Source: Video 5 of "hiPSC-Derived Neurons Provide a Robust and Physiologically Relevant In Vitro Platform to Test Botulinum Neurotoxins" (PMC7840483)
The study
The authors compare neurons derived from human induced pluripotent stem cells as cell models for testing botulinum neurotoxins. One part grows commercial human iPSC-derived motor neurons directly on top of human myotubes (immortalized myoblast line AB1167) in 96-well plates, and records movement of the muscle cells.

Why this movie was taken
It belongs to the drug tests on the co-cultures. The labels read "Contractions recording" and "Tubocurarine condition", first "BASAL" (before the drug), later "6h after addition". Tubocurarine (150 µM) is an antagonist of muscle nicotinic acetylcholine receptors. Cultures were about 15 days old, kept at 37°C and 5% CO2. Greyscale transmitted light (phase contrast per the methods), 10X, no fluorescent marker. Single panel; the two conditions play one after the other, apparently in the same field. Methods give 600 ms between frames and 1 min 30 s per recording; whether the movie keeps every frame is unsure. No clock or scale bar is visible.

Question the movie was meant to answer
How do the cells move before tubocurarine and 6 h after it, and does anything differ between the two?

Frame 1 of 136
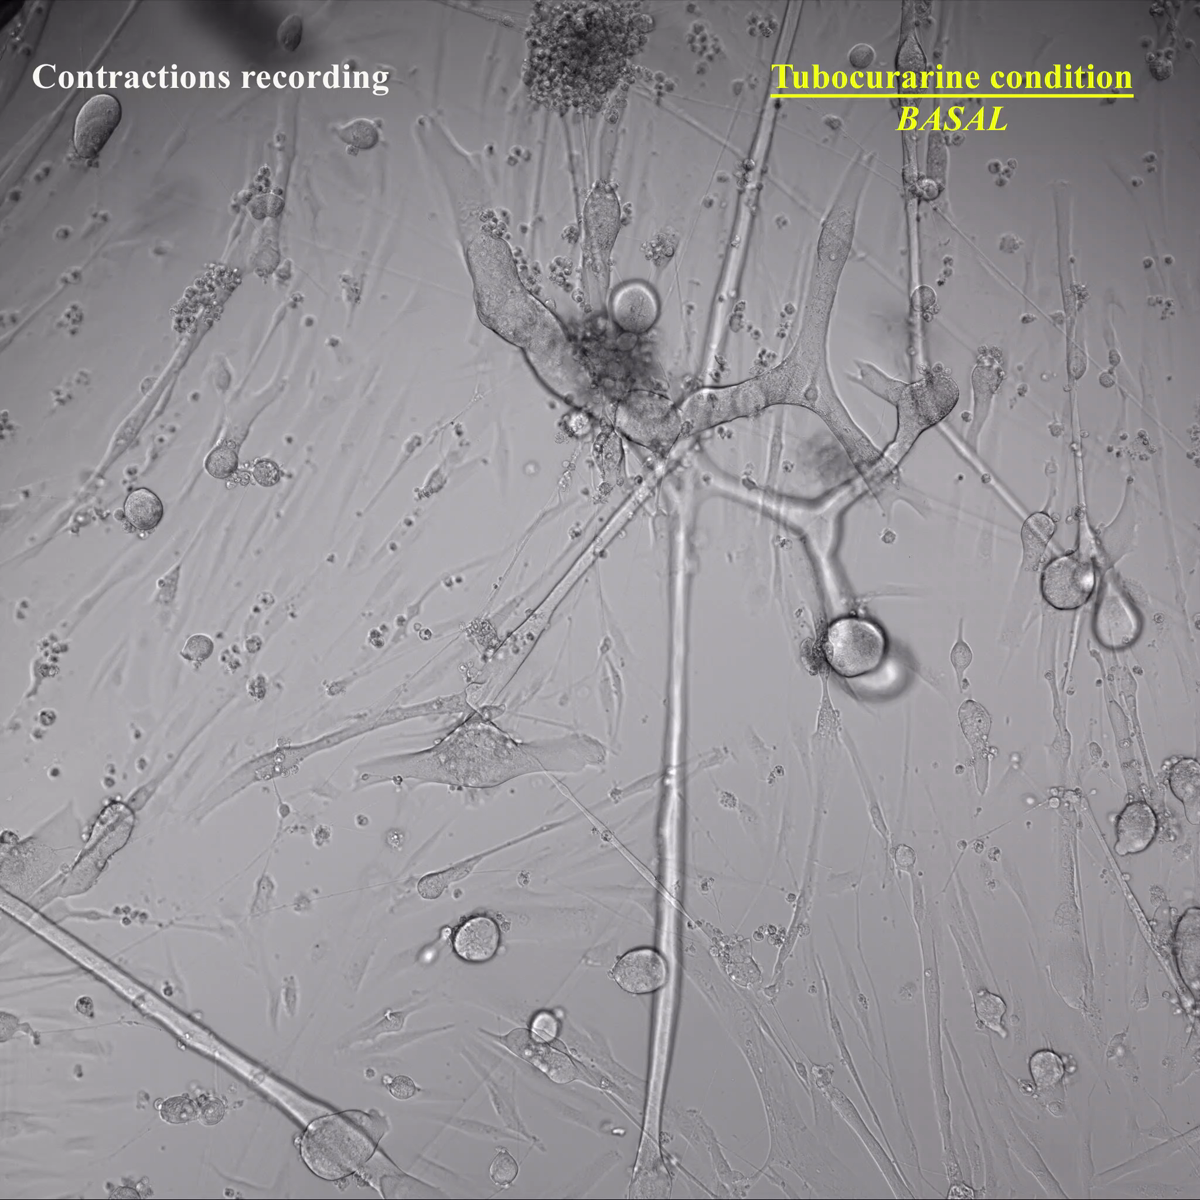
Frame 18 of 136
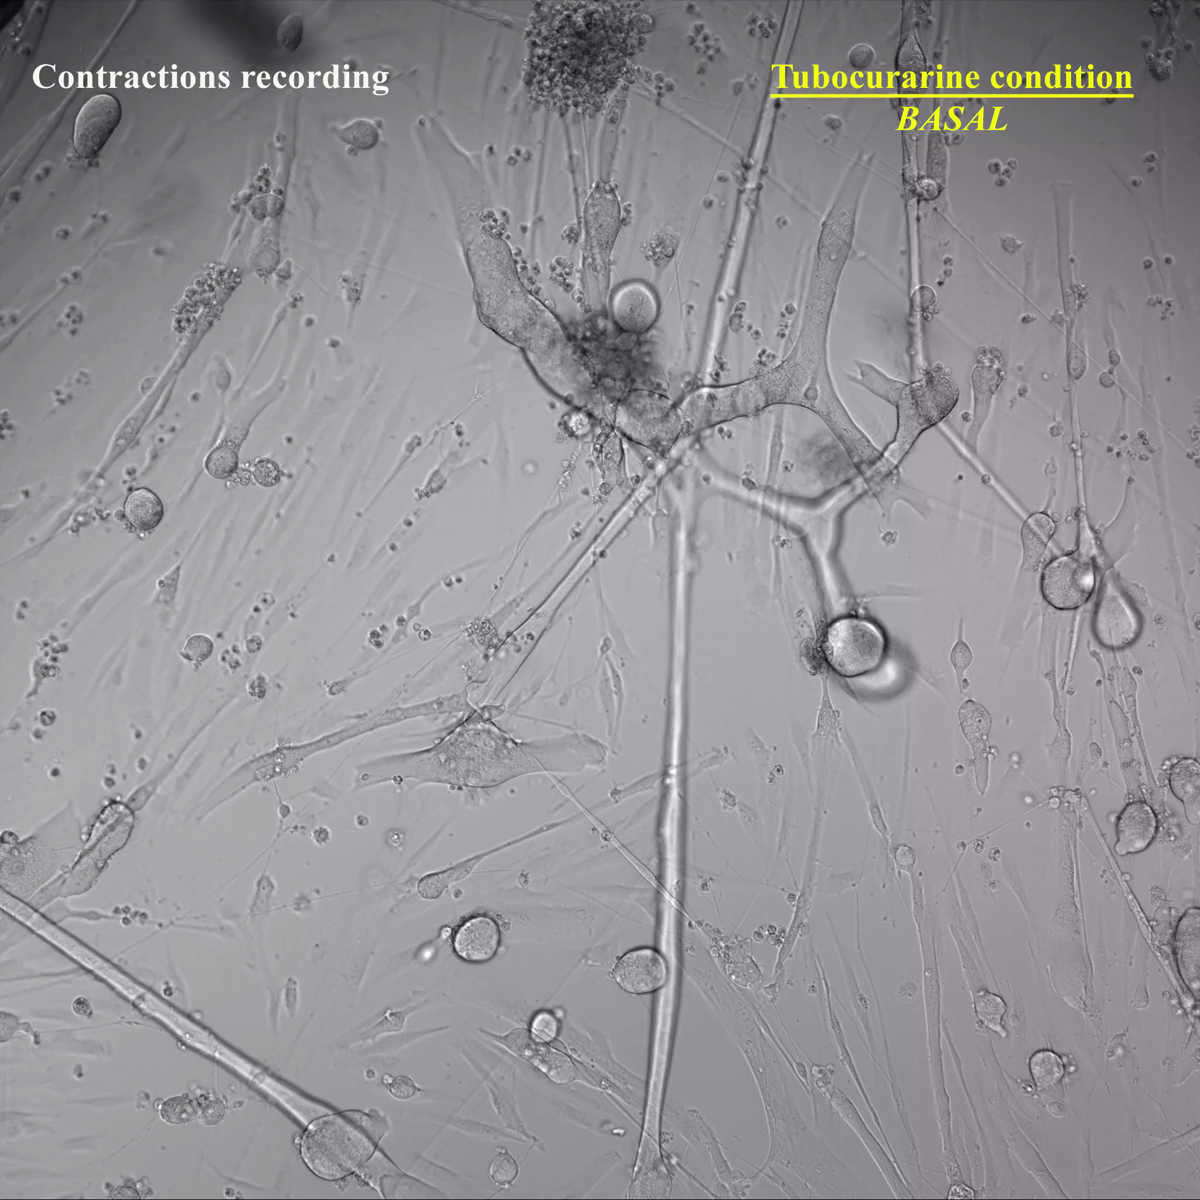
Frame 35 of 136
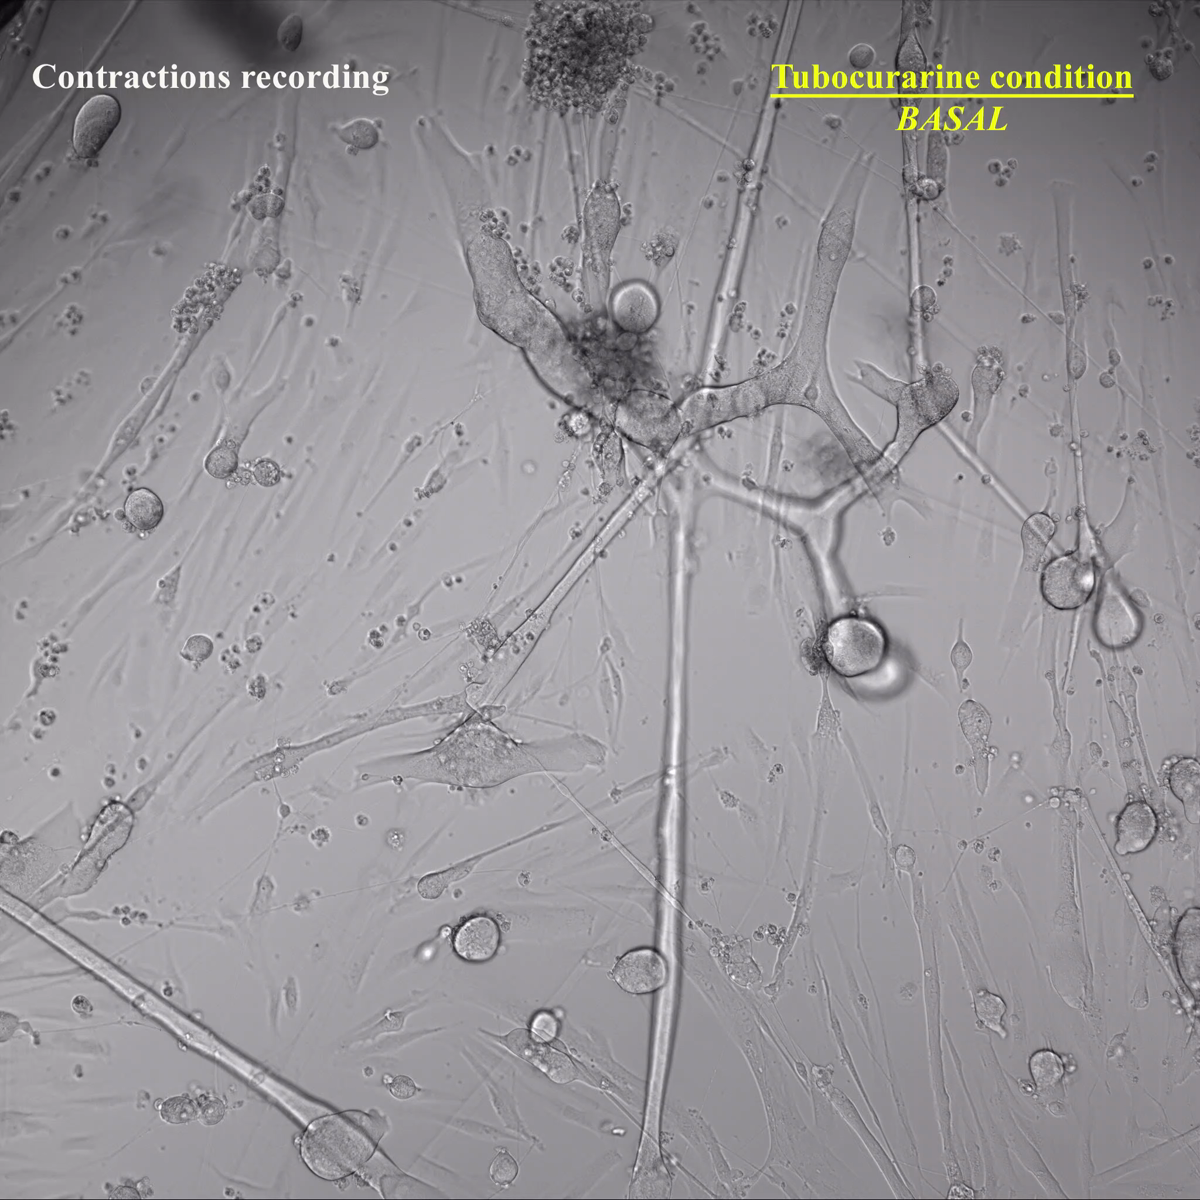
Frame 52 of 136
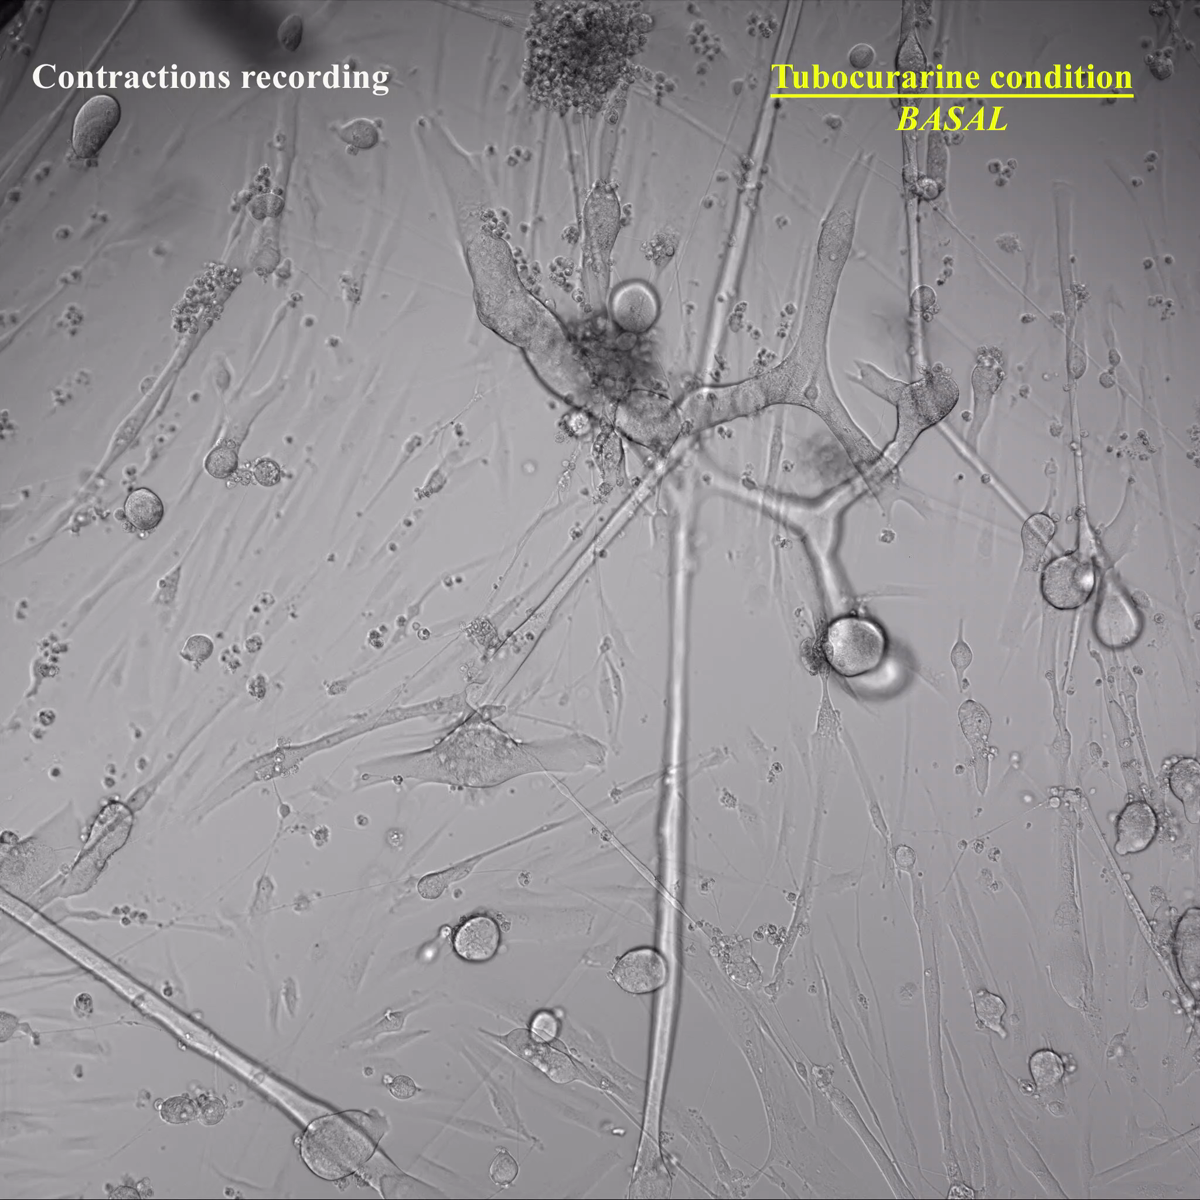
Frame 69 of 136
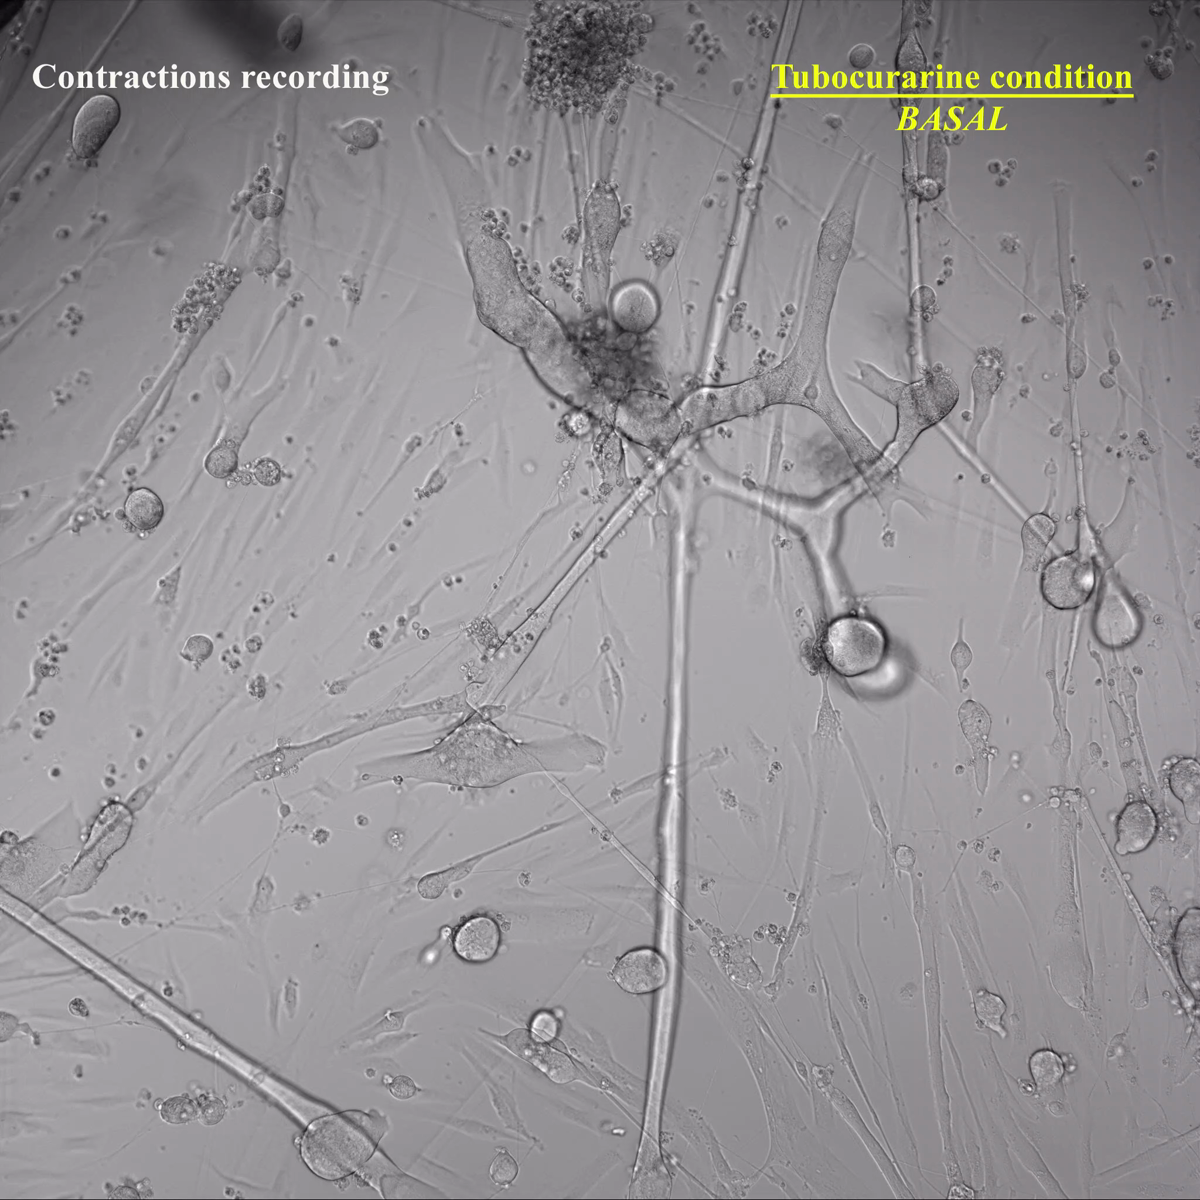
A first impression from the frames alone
The altered geometry may hide contraction: the central myotube swung sideways as a kinked cable and is now straight between anchors. Seen (frames and notes): at baseline the central myotube moved sideways with the hub while its far anchor barely moved, and the oblique branch was the part drawn lengthwise. In tubocurarine the branch is gone, the fibre line is straight and nothing moves. Known: muscle shortening between fixed ends can raise force with almost no displacement. Inference: the central myotube may have been a passive pointer for force made at the hub or branch, so its stillness is weaker evidence of its own block than the summary implies. The free lobes argue the other way, since shortening should move unanchored ends, but retracted ends may contract poorly. Receptor block remains likely. The point is that a movement readout can lose sensitivity when anchors fail.

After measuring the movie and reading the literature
Towed muscle fibre; straightening does not explain stillness
Before the drug, the lower half of one muscle fibre was pulled along by force made higher up; its stillness under curare is not explained by its straighter shape, because motion along a straight fibre would have been detected and one untreated well kept twitching after its own shape changes.

What cannot be tested comes first: this is one drug-treated field, with no direct muscle stimulation, calcium imaging, washout, or untreated field that lost the same branch. The cause of the stillness is therefore inferred.

Before tubocurarine the field twitches as a linked unit, seven times in 69 frames. On the lower central myotube, 12 of 14 beads move up the fibre, by 3 px at the hub falling to 0.4 px at the bottom. That segment is stretched by about 0.4% during each contraction, so it is being towed. Whether it also makes some force is untested. Sideways motion is smaller than axial motion at the hub but equal to it further down. The source of force is not resolved: 7 of 13 beads on the oblique branch move hubward while 6 hardly move, and beads on the upper segment disagree.

Six hours later the oblique branch is a stump and the kink has fallen from 10.6 to 3.6 degrees. No event is detected in 67 frames. Twenty-five of 30 beads stay within about 0.1 px; five less reliable ones reach 0.11-0.26 px. Averaged along the fibre, hub and lobes, no excursion exceeds 0.08 px even for slow events.

Does the straighter shape hide contraction? I removed all sideways motion from the baseline movement and inserted the rest into the silent recording. At 35% of its size it was found in 5 of 5 frames, at 25% in 4 of 5. The untreated field, which also changed shape, still had events in 11 of 61 frames. Its diagonal fibre, straight to about 3 degrees, moved clearly along its length in 5 of those 11 frames; the other six were within noise, and sideways motion was comparable. The BoNT field still moved as well, with smaller events. So shape change with loss of motion occurred in 0 of 2 comparison fields.

Receptor block remains the best account (about 85%). Independent loss of the force-making arm or hub is the main rival (about 10%); masking by straightening alone is unlikely (about 3%), though force at truly fixed length needs calcium or force recording to exclude.

The paper plots abolished contraction (Fig. 7C) and lists the videos in Fig. S4; the passages read do not discuss retraction or towing. Nearest known work shows attachment distorting motion readouts and active cells stretching weaker ones (PMC9299844); MUSCLEMOTION's authors state it does not measure absolute shortening or force. What is left is one documented example, of practical use: count a connected group of fibres as one unit.

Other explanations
(1) Straightening hides ongoing contraction, about 3%. For: kink 10.6 to 3.6 deg; mid-fibre sideways motion was as large as axial. Against: axial-only injection detected, free lobes (2 beads) and hub still to 0.08 px. True force at exactly fixed length in every segment cannot be excluded without force or calcium. (2) The force-making branch or hub was lost or failed independently of receptor block, about 10%. For: branch is a stump; only this field lost it. Against: hub and upper fibre persist; 2 of 2 comparison fields with shape change still move. (3) Chance pause, about 2%. For: baseline gap of ~20 frames, frames 56-69 quiet. Against: 67 silent frames and group data in Fig. 7C. (4) Insensitive measurement: not a viable explanation for events of 0.2 px or more along the fibre.

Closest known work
PMC9299844 (opened) is nearest: attachment to rigid substrate distorts motion readouts, and its model has strongly activated cells stretching weaker neighbours. Same principle; differs in being cardiomyocyte monolayers without anchor loss or curare. PMC5805275 (opened): MUSCLEMOTION does not measure absolute shortening or force, and transverse movement must be considered; same caveat for the same tool. PMC9378739 (opened): force of myotubes from wrinkles; a remedy. PMC7599749 (opened): tubocurarine halts contraction in a human myotube/rat cord coculture, later recovering; same drug effect. PMC11815696 seen only as a search opening. Left as new: bead-level stretch of one myotube segment in one curare-test field; five searches found no such report.

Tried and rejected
Withdrawn from the first version: that baseline motion was 'chiefly axial' (true only at the hub; equal to sideways motion at y 764-779) and that the control diagonal moved mostly along itself (true only in its largest event). Large templates on smooth fibre gave unstable axial values. Label-contaminated beads ignored. First tile run gave no output, rerun; a check partly failed. Alternate-frame flicker at 6 h (frames 97-113, 127-136) read as whole-field jitter: background SD 0.175 px in y, amplitude 0.049 on fibre tiles vs 0.045 overall; its mean y component was higher on fibre (0.027 vs 0.012 px), which is tiny but unexplained. BoNT 6 h had 13 event frames versus 12 before, though smaller (0.18-0.63 vs 0.40-1.09), so my adaptive threshold does not reproduce the paper's fall in frequency. Injections used a shifted copy of the baseline field; slow injections were added to traces, not images. Dense flow not used as evidence.

